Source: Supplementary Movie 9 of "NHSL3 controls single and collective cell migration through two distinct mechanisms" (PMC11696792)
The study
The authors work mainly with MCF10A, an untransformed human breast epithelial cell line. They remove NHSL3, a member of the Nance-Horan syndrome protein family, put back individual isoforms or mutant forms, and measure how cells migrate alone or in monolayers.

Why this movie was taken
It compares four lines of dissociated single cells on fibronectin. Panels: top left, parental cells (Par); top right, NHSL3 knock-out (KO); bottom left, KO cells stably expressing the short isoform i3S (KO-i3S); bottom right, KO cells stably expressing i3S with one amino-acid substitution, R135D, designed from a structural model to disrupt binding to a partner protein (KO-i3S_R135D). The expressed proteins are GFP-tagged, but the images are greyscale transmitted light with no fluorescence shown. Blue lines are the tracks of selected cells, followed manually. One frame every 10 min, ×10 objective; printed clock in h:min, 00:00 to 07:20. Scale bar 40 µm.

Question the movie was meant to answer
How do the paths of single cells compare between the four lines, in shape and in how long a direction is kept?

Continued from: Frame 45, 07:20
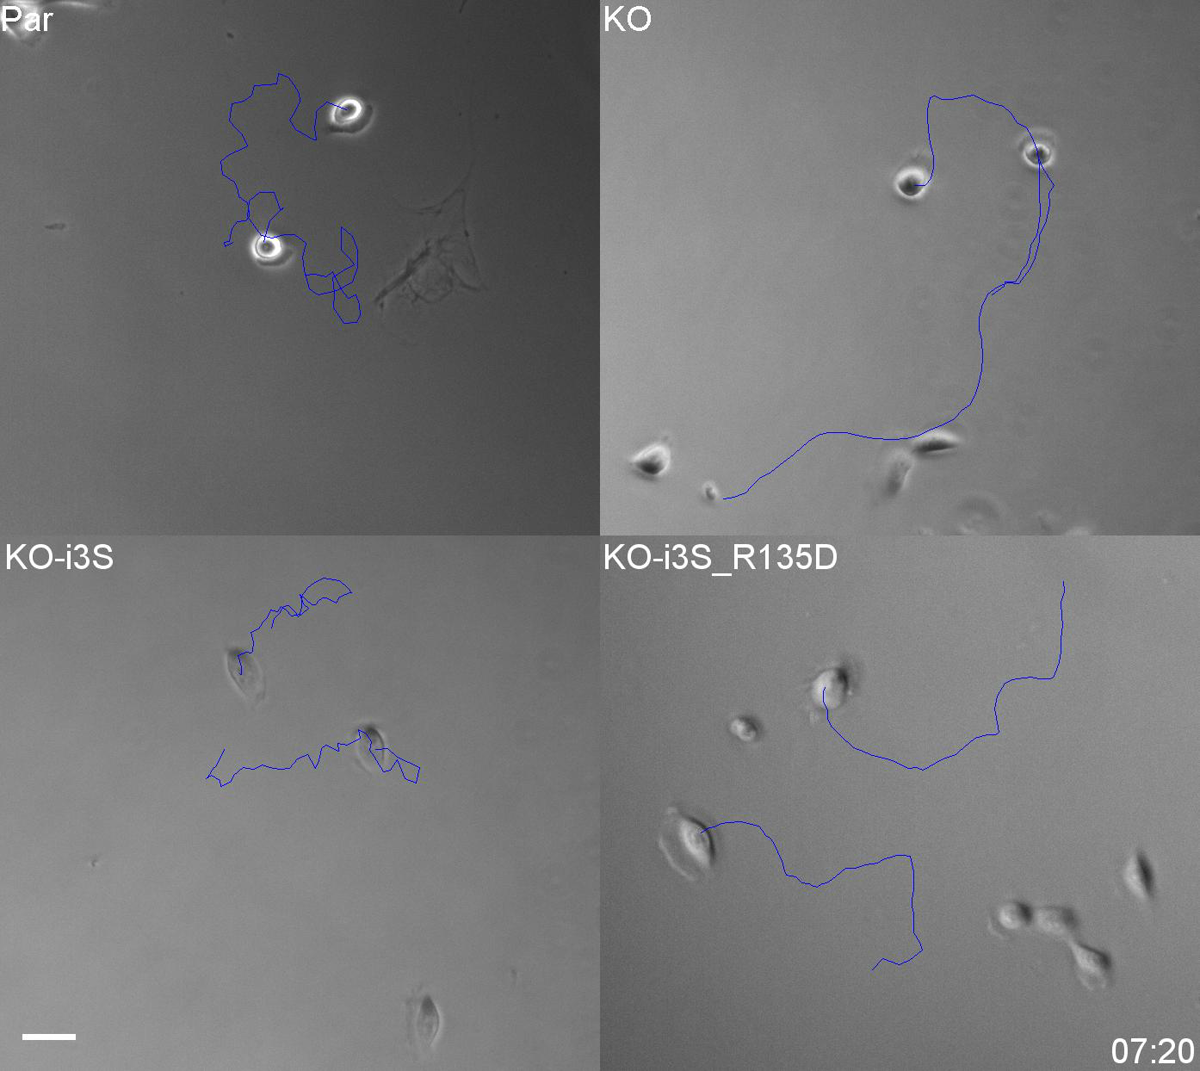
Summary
Isolated breast epithelial cells crawl on fibronectin by extending a lamellipodium, probably through branched actin assembly, and drawing the thick body after it. They started at different stages of spreading at 00:00, and most tracked cells were crawling by 00:20. Cells turned in several ways. The front could travel round the edge, as in the right parental cell from 03:50 to 04:50. Two fronts could compete until one won, as in the upper R135D cell from 01:30 to 01:50 and the right parental cell around 03:30. A front could also collapse and re-form elsewhere, as in the right parental cell around 05:20. Front swings did not always turn the body, so traction probably averages short fluctuations. Rear release mattered too: the lower R135D cell stretched a tail at 05:10 and surged as it shortened by 05:40. Several untracked cells divided. Until about 02:40 the knock-out cells already held direction best, while R135D overlapped with parental; by 07:20 parental and i3S paths were kinked and looping, and knock-out and R135D paths were mostly smooth arcs.

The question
The movie answers partly. Knock-out and R135D cells hold or smoothly change direction, whereas parental and i3S cells turn sharply and often. The mean cosine between headings 30 min apart is about 0.39 and 0.08 for the two parental cells, 0.86 and 0.88 for knock-out, 0.36 and 0.44 for i3S, and 0.82 and 0.77 for R135D. Speeds overlap (about 35–58 µm/h), so the difference is in steering, not pace. This suggests that NHSL3 limits persistence, that i3S restores this, and that R135D does not, probably because it binds its partner poorly. Another movie of the study shows the same smoother paths in two knock-out clones. Relatives differ in sign: NHSL1 depletion raises persistence in these cells [PMC10272187], whereas NHS loss lowers it [PMC13578402]. Net displacement overlaps: about 40 and 135 µm for parental, 100 and 350 for knock-out, 45 and 115 for i3S, and 200 and 165 for R135D. Sharp turns also occur in knock-out (upper cell, 05:40) and R135D cells. Two selected, hand-tracked cells per line, unseen expression levels and no view of binding leave the mechanism untested.

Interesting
First, the lower knock-out cell reaches the upper one's starting point by 05:10, stays within about 7 µm of its old path until 06:20, drifts about 13 µm off by 06:50 and rejoins by 07:20. It may be reading deposited matrix, in which case its persistence would be partly borrowed. Confidence is low, from one pair. Staining for fibronectin and laminin left behind, and comparing follow rates with randomised tracks, would test this.

Second, two R135D cells largely lose their lamellipodium and regrow it on the same side without turning: the upper one at 04:40 and the lower one at 07:00. Polarity may be stored elsewhere, perhaps in adhesions, rear contractility or microtubules. The events are clear, but the explanation is a guess. Imaging Rac activity and myosin through such pauses in all four lines, and measuring where fronts regrow, would test it.

Third, cells that meet become tethered. Two R135D cells arrived separately, met around 02:10, stretched a bridge and parted by 04:30; two knock-out cells met by 00:20 and stretched one that was gone by 03:30. These bridges are probably cell–cell adhesions pulled into strands, not midbody links. The R135D pair then divided within about 30 min of each other, around 05:00, which may be coincidence. Confidence is high for the separate arrivals and low for the nature of the bridge; imaging E-cadherin and tubulin would settle it.

